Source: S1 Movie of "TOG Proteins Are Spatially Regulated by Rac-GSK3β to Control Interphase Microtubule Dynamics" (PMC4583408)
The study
The authors use cultured Drosophila S2 cells to ask how the small GTPase Rac, the kinase GSK3β and the microtubule plus-end proteins Msps (XMAP215 family) and Orbit (CLASP family) affect interphase microtubules.

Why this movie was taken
It is part of the basic description of microtubules in these cells, before the perturbation experiments. A single S2 cell transfected with mCherry-tubulin, which labels microtubules, is filmed by TIRF microscopy; no other treatment is stated. For live imaging, cells were plated on concanavalin A-coated glass, on which they spread. One panel, shown in inverted contrast (microtubules dark on a light background). The paper calls the central, organelle-rich region the "cell cortex" and the outer zone, where lamellae form, the "periphery". The printed clock runs from 0 to 480 over 161 frames, so 3 units per frame; the unit is not printed but is probably seconds (the general methods give 1 s intervals for 4 min for microtubule movies, which does not match). Scale bar 5 µm.

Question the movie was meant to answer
How are microtubules arranged in a spread S2 cell, and how do they behave over time in its different regions?

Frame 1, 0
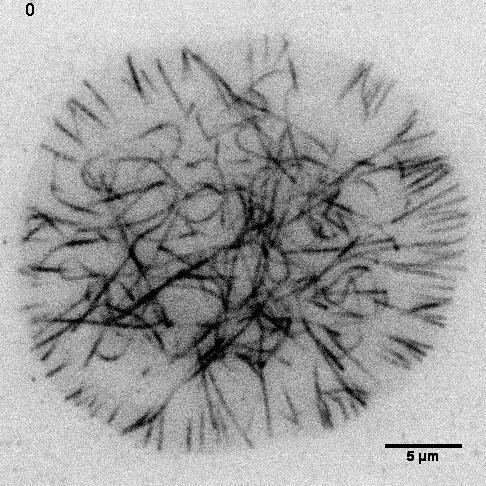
This Drosophila S2 cell has spread into a disc nearly 30 µm across on concanavalin A, and mCherry-tubulin reports the microtubules near its adherent surface. Microtubules are polar polymers of αβ-tubulin whose plus ends alternate between growth, pause and shortening. In other work, Msps speeds plus-end growth, Orbit favours pausing and rescue, and kinesin-1 can slide and bend whole microtubules. Interphase S2 cells are also known to nucleate microtubules largely without functional centrosomes. The study asks how Rac and GSK3β tune such regulators by region; this untreated cell supplies the baseline.

The array is already divided into two zones. In the organelle-rich centre, microtubules cross, curve and loop, with thick, dark tracks that are probably bundles, and no single aster dominates, which fits dispersed nucleation. Some rounded gaps may be organelles that microtubules skirt. In the periphery, microtubules are sparser, straighter and mostly radial, many ending close to the cell edge, probably with plus ends outward, though tubulin label cannot show polarity. Many look like short, isolated rods, but TIRF detects only the lowest 100–200 nm or so, so they may be the ends of longer microtubules descending toward the glass. One frame cannot reveal which ends are growing, pausing or shrinking.

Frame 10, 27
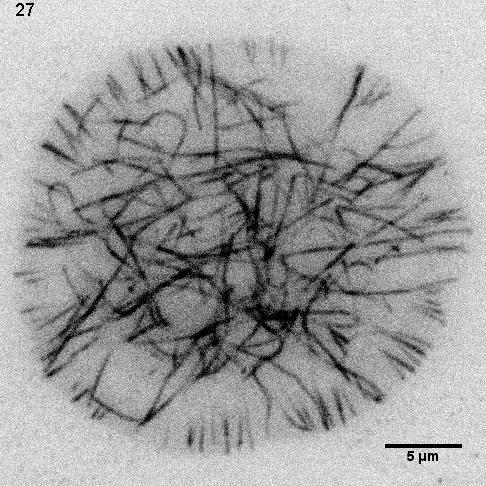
The microtubules of the central zone are being rearranged within tens of clock units, while the cell outline hardly changes. The thick diagonal bundle has given way to a shorter, bowed track beside a rounded gap. That gap persists as microtubules bend around it, which strengthens the organelle interpretation. A long transverse array has also assembled in focus across the upper centre, mainly between 6 and 18; growth, bundling, sliding or descent toward the glass could each contribute.

Near the edge, one lower-left microtubule bows until 15 but lies straight at 18 with its outer end still close to the margin, so a bending load was probably released before it lost length between 18 and 24. Just beside it, another microtubule extends straight toward the margin by about 2.5 µm between 9 and 18 while its inner end stays put. If the clock is in seconds, that is near 17 µm/min, and this one-ended extension suggests plus-end growth, though descent toward the glass is possible. Nearby, a microtubule or bundle formed an arc along the margin, then a sharp bend by 24, so it is probably under compression from growth or motor forces. Elsewhere, the peripheral fringe stays radial although individual rods change, which suggests turnover within a steady arrangement.

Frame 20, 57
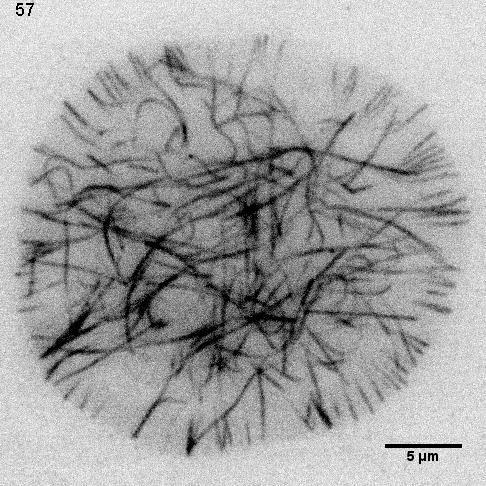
Active forces are bending the central microtubules, while the fringe renews its members. Left of the persistent rounded gap, tracks that were fairly straight at 27 bow from about 36 onward, and by 57 a thick arc curves past the gap. The transverse array now appears to turn back in a tight hairpin at its right end, visible from about 42, although separate overlapping filaments could mimic this. Isolated microtubules stay nearly straight over millimetres against thermal forces, so such micrometre-scale curvature implies active load, probably kinesin-1 sliding against crosslinks or growth against obstacles.

At the upper-right margin, the thick rod loses its outer stretch between 33 and 42, by shortening, inward sliding or lifting from the glass, and short radial rods occupy that sector. From 48 to 57 polymer extends outward again along the same track by nearly 2 µm, about 12 µm/min if the clock is in seconds. Loss followed by regrowth is what dynamic instability predicts, though a second microtubule could be using the track. The compressed marginal arc at lower left also disappears, and small radial rods later line the edge there. Local replacement therefore keeps the fringe radial, with the cell outline nearly fixed.

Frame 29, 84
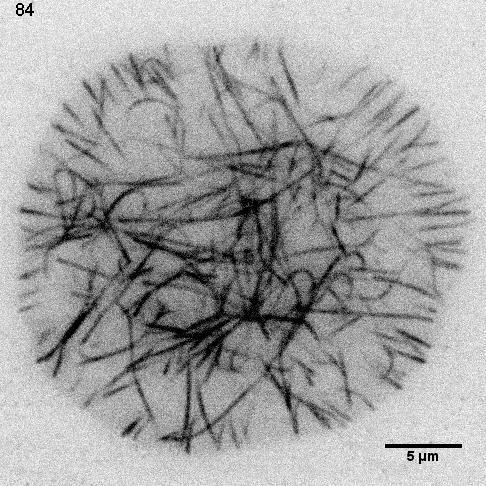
The central array now releases bends as well as making them, partly by taking a bundle apart. The upper part of the thick arc left of the rounded gap straightens into a diagonal between 60 and 72, then lines up with filaments leading to the lower-left bundle, while a thin lower limb of the arc stays in place and remains curved. The arc was therefore more than one filament, probably joined by crosslinkers until its members separated, so elastic recoil can explain only part of the change. The lower limb itself extends about 5 µm toward the margin between 57 and 78, roughly 20 µm/min until 66 and half that afterwards if the clock is in seconds. Extension of one end along a lasting path suggests plus-end growth that slows near the edge.

At the crossing nearer the left edge, a microtubule's inward tail disappears between 57 and 66, then a stub extends by roughly 1.5 µm between 72 and 84. Shrinkage followed by regrowth would fit dynamic instability, but a small loop beside the stub also opens, so sliding of stored length is equally possible.

Longer microtubules on the right side are lost while straight radial rods fill the upper-right fringe, which again suggests local turnover. The transverse array's "hairpin" now resembles an angular junction, favouring overlapping filaments over one bent microtubule.

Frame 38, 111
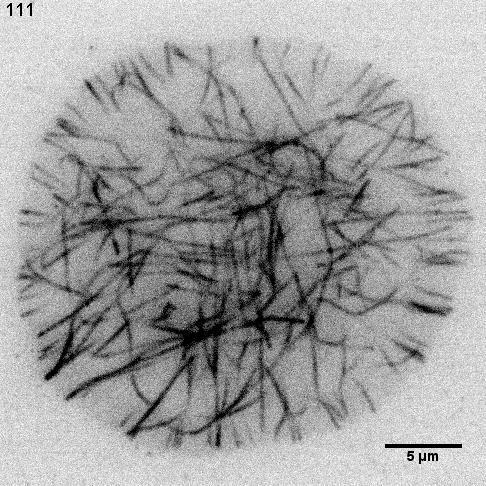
Central microtubules are now extending into the periphery as bundles. Below the rounded gap, a splayed fan gathers into one thick bundle, probably as crosslinkers zip neighbours together, and its outer tip advances about 3 µm between 90 and 108. If the clock is in seconds, that averages roughly 10 µm/min, plausible for plus-end growth. The bundle's thickness also allows kinesin-1 sliding, and tubulin label alone cannot separate the two. The tip slows as it nears the margin and hardly moves after 108, which could reflect a barrier or regional control of plus ends. A second thick diagonal forms nearby by 108.

At the upper right, a long filament reaches the edge and appears to fold sharply back there, as expected when continued growth or pushing meets resistance, though two filaments might overlap.

The arc rimming the rounded gap breaks up, and fine filaments now cross its upper part. The gap is therefore less fixed than earlier notes implied: an organelle there may have moved or lifted, or the gap was only a space between filaments.

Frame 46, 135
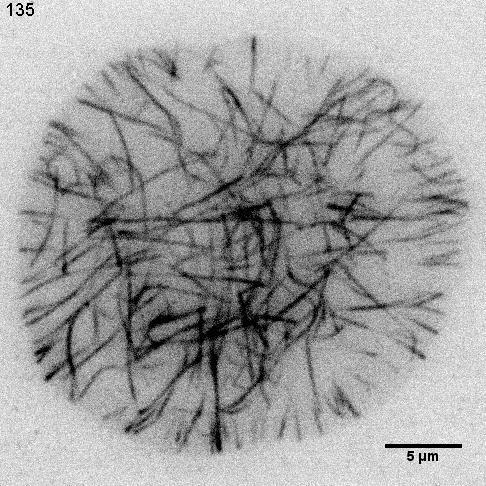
The outward-reaching bundles prove temporary. The thick lower-left bundle that stalled near the margin thins after 114 and no longer reaches that site as one thick strand by 135. Depolymerisation, unzipping or withdrawal could explain this, so peripheral arrival did not stabilise it for long. Its thick neighbour bows into an arc, again suggesting load.

At the left-hand crossing, two converging filaments send a shared tip outward by roughly 4 µm between 111 and 123. If the clock is in seconds, that is near 20 µm/min, faster than typical S2 plus-end growth, so sliding or filaments entering the TIRF field probably contributes. Further inward, a short curled bundle opens into a hairpin by 132, perhaps buckled by motors.

The upper transverse array loses its left arm by about 120, and a long diagonal toward the upper-right fringe replaces it by 135. Central tracks are thus remodelled over tens of clock units, while the periphery stays mainly radial.

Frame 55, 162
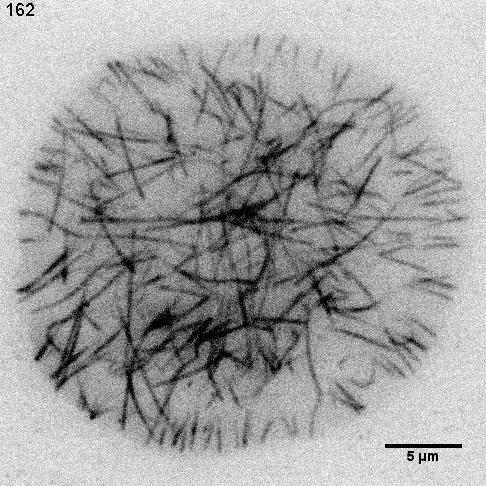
Peripheral microtubules can be lost in one sector while neighbours extend beside it. The thick bundle at the bottom of the cell touches the margin until about 144, then loses roughly 4 µm of its outer stretch by 153; its inner remnant looks kinked by 162. If the clock is in seconds, that loss is near 25 µm/min. Rapid shortening, perhaps by several microtubules together, could explain it, as could inward sliding or lifting from the glass. Short radial rods line that edge afterward, consistent with replacement or with outer ends left in the TIRF field.

Just to the left, a fine filament lengthens progressively toward the margin from 144 to 156 at roughly 10–15 µm/min on the same assumption, a good candidate for plus-end growth.

The bowed lower-left bundle straightens by 150, again suggesting released load. In contrast, a transverse track spanning most of the cell persists throughout, so central remodelling is uneven.

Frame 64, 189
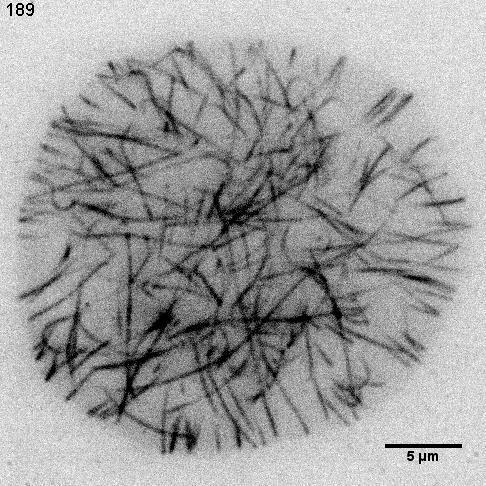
The sector at the bottom of the cell, which lost its thick bundle earlier, is refilled from the centre by microtubules that lengthen outward one after another along straight, lasting paths. One gains about 2.8 µm between 162 and 171 and reaches the margin; another gains about 2 µm between 171 and 180. If the clock is in seconds, these are roughly 19 and 13 µm/min. Progressive one-ended extension favours plus-end growth, though sliding or descent toward the glass could contribute. By 189 several nearly parallel microtubules fill the sector. At the lower-left margin, a microtubule extends along the edge, its leading end travelling nearly 4 µm between 171 and 183, so the margin guides polymer as well as stopping it.

At the upper right, a long filament touching the edge at 171 loses its inner stretch by 186, while short parallel rods remain at the margin. Ordinary shortening from an outer plus end would not remove only the inner part. Severing, minus-end loss or lifting out of the TIRF field fits better, and shows how peripheral rods can look isolated.

Even long central tracks prove temporary. The transverse track that had outlasted its neighbours breaks up after 174. Right of centre, a bundle buckles into a tight arch by 171–174 and then opens into two straighter arms, one lengthening, so load is probably relieved by motion or growth. A new lower transverse bundle forms by 186.

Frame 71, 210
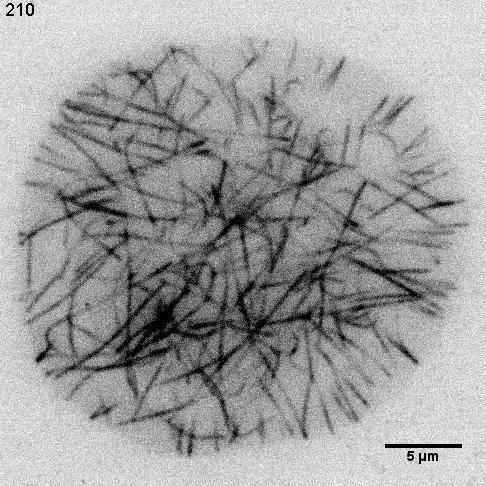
Microtubules reaching the margin are being turned along it. At the bottom of the cell, the nearly parallel microtubules of the refilled sector draw together from about 195 to 204 into fewer, thicker strands, probably zipped by crosslinkers. By 198 one appears to bend sharply at the edge and follow it for about 2.4 µm. The microtubule already travelling along the lower-left margin continues toward this bundle: its leading end moves nearly 2 µm more between 195 and 207 while its trailing end also leaves the lower-left, and by 207 it lies beside the bundle tip. Advance of both ends fits sliding or treadmilling along the edge better than growth alone. The edge itself does not yield, suggesting it deflects arriving polymer.

On the right, a straight rod seems to shift inward along its axis: its outer end withdraws about 3 µm while its inner part advances. Shortening alone cannot do both, so this is a fair candidate for kinesin-1 sliding, though treadmilling or a partner filament is possible.

Filaments also converge on several local foci in the centre, and the one at lower left thickens into the cell's densest knot between about 195 and 210. These could be nucleation sites or crosslinked crossings; converging filaments alone cannot distinguish them.

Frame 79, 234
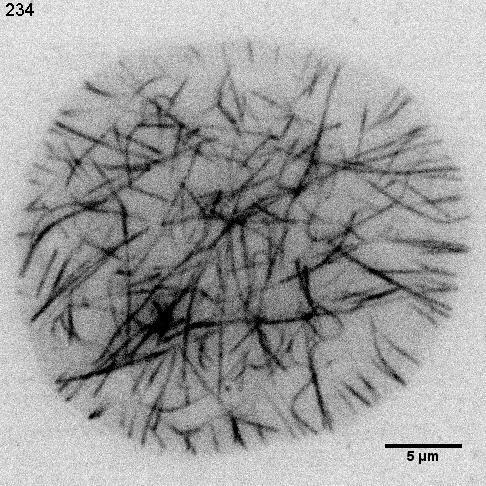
Motor forces and crosslinking probably continue to rework the array. Right of centre, a long straight microtubule draws back steadily by about 2 µm at its outer end as its inner part breaks from the lower focus and, from about 225, curves. Shortening explains the retreat but not the bending, so inward sliding against resistance probably contributes.

The lower transverse bundle becomes a straighter, continuous track by 222. A thick side bundle appears above it at 225 and reaches about 3.5 µm by 231; such thickness so quickly suggests zipping, sliding or descent toward the glass more than new growth. The lower focus loses its diagonal spoke yet remains on the transverse track, weakly favouring a crosslinked crossing over a nucleation site. The dense lower-left knot holds its tubulin throughout.

At the left margin, a straight bundle bows into an arc as its outer end shifts about 2.5 µm along the edge, again suggesting deflection. At the bottom, the marginal track thins from about 228 and breaks up by 234, so deflected polymer is not retained there for long. Long filaments enter the sparse upper-right sector by 231.

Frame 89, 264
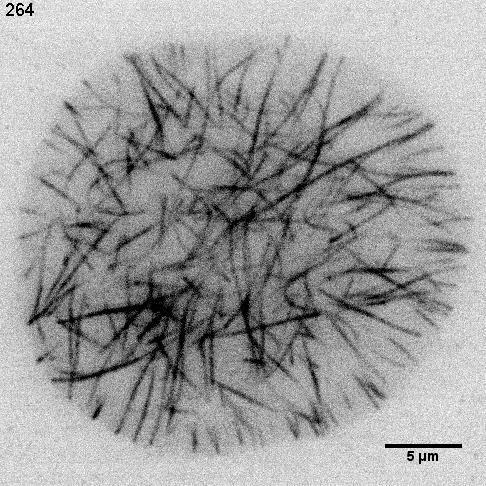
The lower-left concentration of microtubules is probably serving as a store from which polymer is exported. After about 249 a thick, straight bundle emerges from it, and its outer tip advances roughly 3.5 µm by 264, at a nearly steady pace, while its inner end stays within the dense region. In seconds, that averages about 14 µm/min. The speed alone would allow growth, but a strand this thick from the start favours kinesin-1 sliding filaments past one another, or several microtubules extending together; descent toward the glass could contribute.

At the left margin, the bowed bundle from 234 disperses, and several nearby filaments gather their outer ends at one edge site by 258. Crosslinking or cortical capture could focus them. The long track linking this fan to the centre breaks into short remnants.

The lower transverse track also loses its side connections, leaving a fragment about 8 µm long. Meanwhile long filaments refill the sparse upper fringe, so loss in the centre accompanies local peripheral replenishment, not overall collapse.

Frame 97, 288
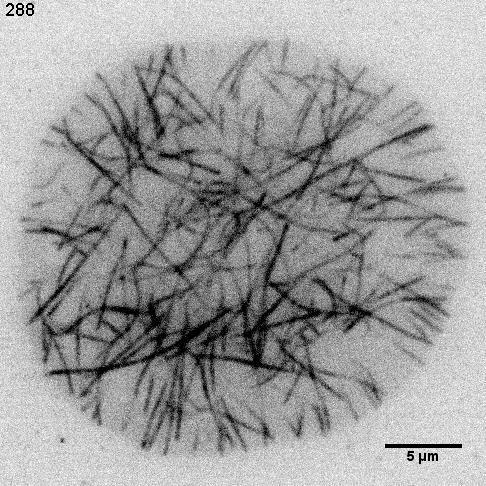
The lower-left microtubule store is being drawn out into long bundles, extending the export inferred at 264. Its dense knot disperses as diagonal filaments align, and by 285–288 a thick bundle runs roughly 12 µm from the lower-left margin into the centre. Crosslinkers zipping sliding microtubules together would explain this better than new growth alone. The bundle exported earlier no longer runs straight; its outer part bows by 285, probably under load.

Beneath the lower transverse track, a short bundle lengthens toward the lower-left store by about 3.5 µm between 267 and 285. Nearly half of this comes between 267 and 270, near 30 µm/min if the clock is in seconds, which favours sliding or descent toward the glass; the slower remainder, about 8 µm/min, is compatible with growth.

Right of centre, a hooked microtubule curls into a loop about 2.5 µm wide by 273, then opens into a broad arch, so bending force is applied and partly released within tens of units. The transverse track, a fragment at 264, loses its left stretch but now connects with filaments leading to the right-hand fringe, so its isolation was temporary.

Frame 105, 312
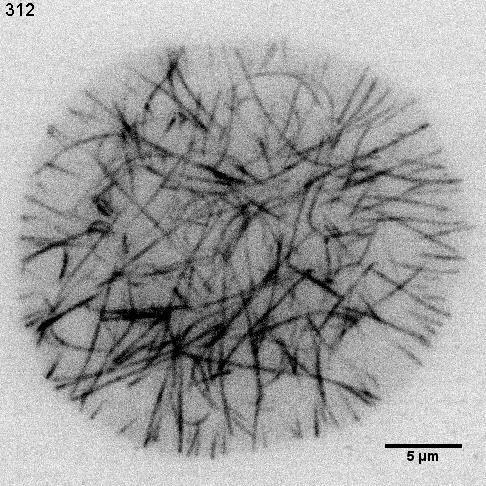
The long lower-left bundle comes apart again, so the zipping inferred at 288 was reversible. It moves as one thick strand until about 300, then splays into several nearly parallel microtubules, which would fit crosslinks turning over while motors shift the filaments.

Just above it, a roughly 2 µm rod at 300 becomes a thick bundle that reaches the margin by 303 and connects inward to a central crossing by 309–312. Its outer end advances nearly 2 µm between 300 and 303. If the clock is in seconds, that is near 40 µm/min, too fast for ordinary plus-end growth, so sliding or descent toward the glass is more likely.

At the inner end of the left-margin bundle, two tight curls about 1 µm across appear by 309–312, probably microtubules buckled by motors against crosslinks.

At the lower right, the central track now runs continuously to the margin, and long filaments enter the bottom fringe, so the centre again supplies the periphery.

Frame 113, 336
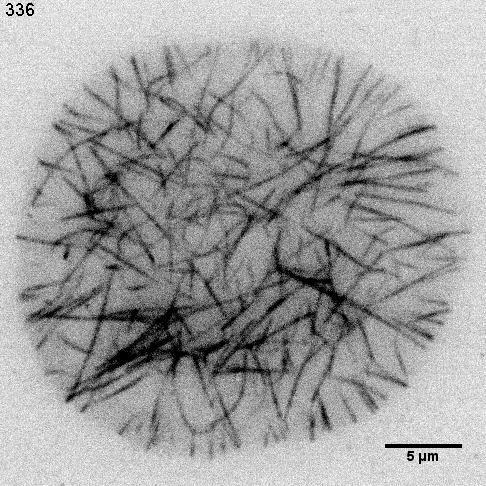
The lower-left store is re-forming, so the splaying seen at 312 was no more permanent than the zipping before it. By 321 its parallel microtubules gather into a thick, bowed strand. From about 327 they condense with filaments from the neighbouring crossing into a dense wedge that remains at 336. Such rapid gathering fits crosslinkers and motors rearranging existing polymer, probably more than new growth, though descent toward the glass could add to it. Meanwhile, the thick transverse bundle above becomes a thinner track reaching the left margin.

The tight curls near the left edge persist until about 327, then give way to straighter, crossing filaments by 333–336. Release of stored bending would explain this, but breakage or replacement is also possible.

At the lower right, the track that ran continuously to the margin loses its inner stretch by 321–324 while a short outer rod remains. As at the upper right earlier, this favours severing, minus-end loss or lifting over plus-end shortening.

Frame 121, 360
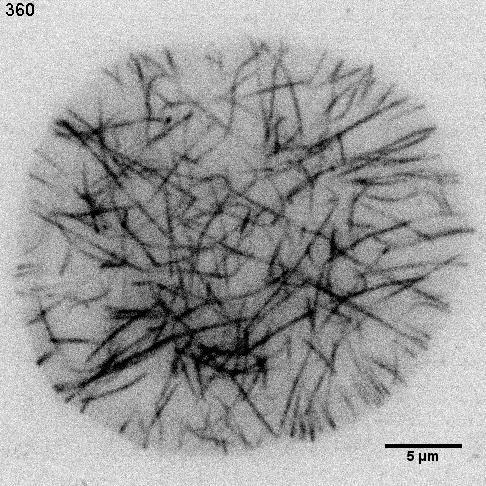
The lower-left store is redistributing its polymer again. Its dense wedge separates from about 345 into strands, and a long bundle then links the margin to the centre. Meanwhile, a fan of filaments converging below centre condenses by 351–357 into a tangle of short, crossing segments. Crosslinkers and motors probably gather existing microtubules there, although local nucleation or descent toward the glass could contribute.

To the left, a long, steep filament shortens progressively from its outer end, losing about 5.5 µm between 339 and 351 while it stays straight and its inner end holds its place. In seconds that is a steady 28 µm/min, which makes this one of the clearest candidates for catastrophe and depolymerisation, although an end lifting gradually from the glass could look similar. The thin transverse track nearby loses about 4 µm between 354 and 360, near 40 µm/min and more abruptly, so lifting or inward sliding is likelier there. A short rod that was already at the margin persists, and by 357 it belongs to a three-armed junction, probably crossed or crosslinked filaments.

At the upper left, filaments align by 357 into a thick bundle joining margin to centre, so bundling into the periphery is not confined to the lower-left store.

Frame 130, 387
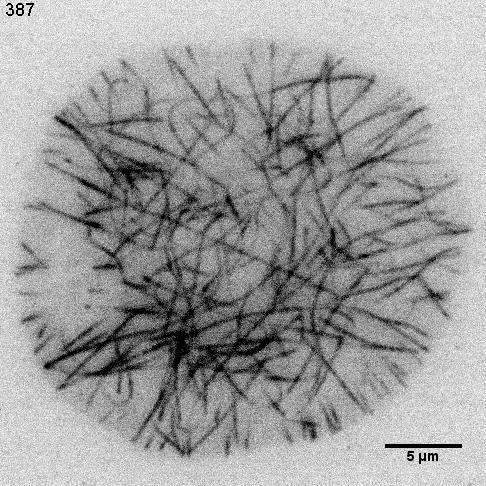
The lower-left store now directs polymer toward the bottom margin. The tangle below centre loosens from about 378 into longer, nearly parallel transverse filaments, while a dense node forms on its left by 384–387 where these meet the lower-left bundles and steep strands fanning toward the bottom edge. Motors and crosslinkers probably align existing microtubules there. A new nucleation site is possible, but thick tracks passing into and beyond the node favour a crosslinked crossing. At the edge, the outer ends of two oblique filaments, still over 1 µm apart at 378, draw together into a V by 387, which fits shared capture or deflection along the margin.

The left periphery meanwhile empties: the three-armed junction is lost early, and by 387 mostly short marginal rods remain. Shortening, inward sliding or lifting from the glass could cause this, so local replenishment does not always keep pace with loss.

At the upper right, a transverse microtubule reaches the margin by 366–369 and appears to turn sharply back, and its inner stretch bows by 387. Growth or pushing against the edge would explain this, though two filaments may simply meet there.

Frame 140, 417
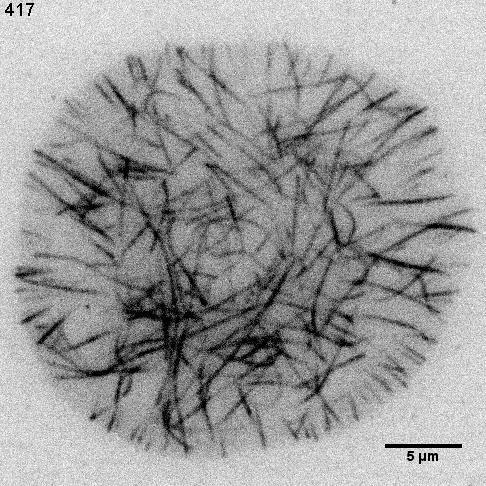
The lower-left store is exchanging its outward bundles for a steep axis through the node. The thick strands reaching the lower-left margin hold until about 396, then thin; by 417 mostly a curved transverse track and short rods remain there. From 402 to 408 a long, bent track links the upper-left filaments to the node, and parallel strands continue to the bottom margin. Motors and crosslinkers probably realign existing polymer, though loss in one direction and growth in another could also contribute. Thick tracks crossing the node again favour a crosslinked crossing.

The left periphery recovers, so its emptying was temporary. One filament's outer end advances about 2.2 µm between 396 and 414, reaching the margin while its inner end stays in place. That is roughly 7 µm/min if the clock is in seconds, a good candidate for plus-end growth.

At the upper right, the sharply turned filament becomes wavy by 402 and arched by 408–411, favouring a compressed microtubule over two meeting ends. Right of centre, another track closes into a teardrop loop by 417, probably under motor load.

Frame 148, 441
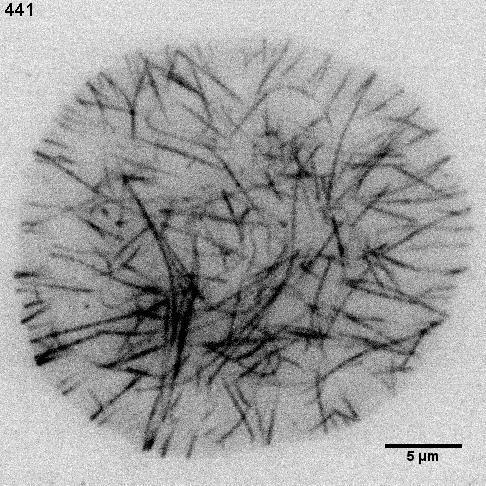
The lower-left store is exporting polymer to the lower-left margin again, so the shift to a single steep axis inferred at 417 was only temporary. A bundle emerging from the left of the node advances about 4 µm between 420 and 438 and reaches the margin, its inner end still within the dense region. If the clock is in seconds, that is roughly 13 µm/min; growth could manage this, though sliding may contribute. A second bundle approaches below it, its tip still about 2 µm from the edge at 435. A thick marginal rod stays steep until then, but by 438 the second bundle ends at its site; crosslinkers may have swung the rod into line, or the bundle replaced it.

The steep axis is also rebuilt. A short rod above the node thickens and merges with it by 426–429, then a thick strand extends downward, and by 438 bundles reach a bottom-edge site left of the earlier one.

Right of centre, the teardrop comes apart between 417 and 420: its curved arm vanishes, its thick limb hardly moves, and a straight thin filament lengthens from its base by 426. An end springing free could do this, but so could loss of one microtubule and growth of another, so release of load is not shown directly.

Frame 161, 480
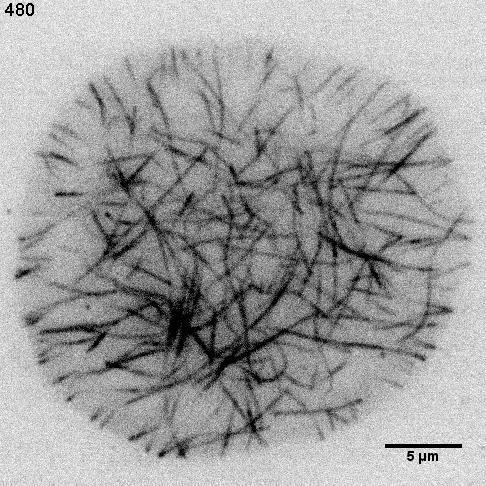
The node exchanges its steep axis for a transverse one, so the outlet rebuilt at 441 was temporary too. Its strands to the bottom margin hold until about 453, thin by 462 and are mostly gone by 474, through shortening, sliding or lifting from the glass. The node itself persists as a dense cluster. To its right, scattered filaments align by 474 into a long, straight bundle, and by 480 a thick link about 2 µm long joins it to the node. Such sudden thickness again favours crosslinking and motor transport over new growth.

Beside that bundle, a steep rod lengthens steadily from roughly 1.5 to 2.9 µm between 462 and 474 while its lower end stays put. In seconds, that is about 7 µm/min, consistent with plus-end growth, here directed inward. Below the bundle, a loop about 2 µm wide lasts from roughly 447 to the end, so not every bend is quickly released.

The movie ends with a tangled, motor-worked centre and a mostly radial periphery, its pattern outlasting its individual filaments.

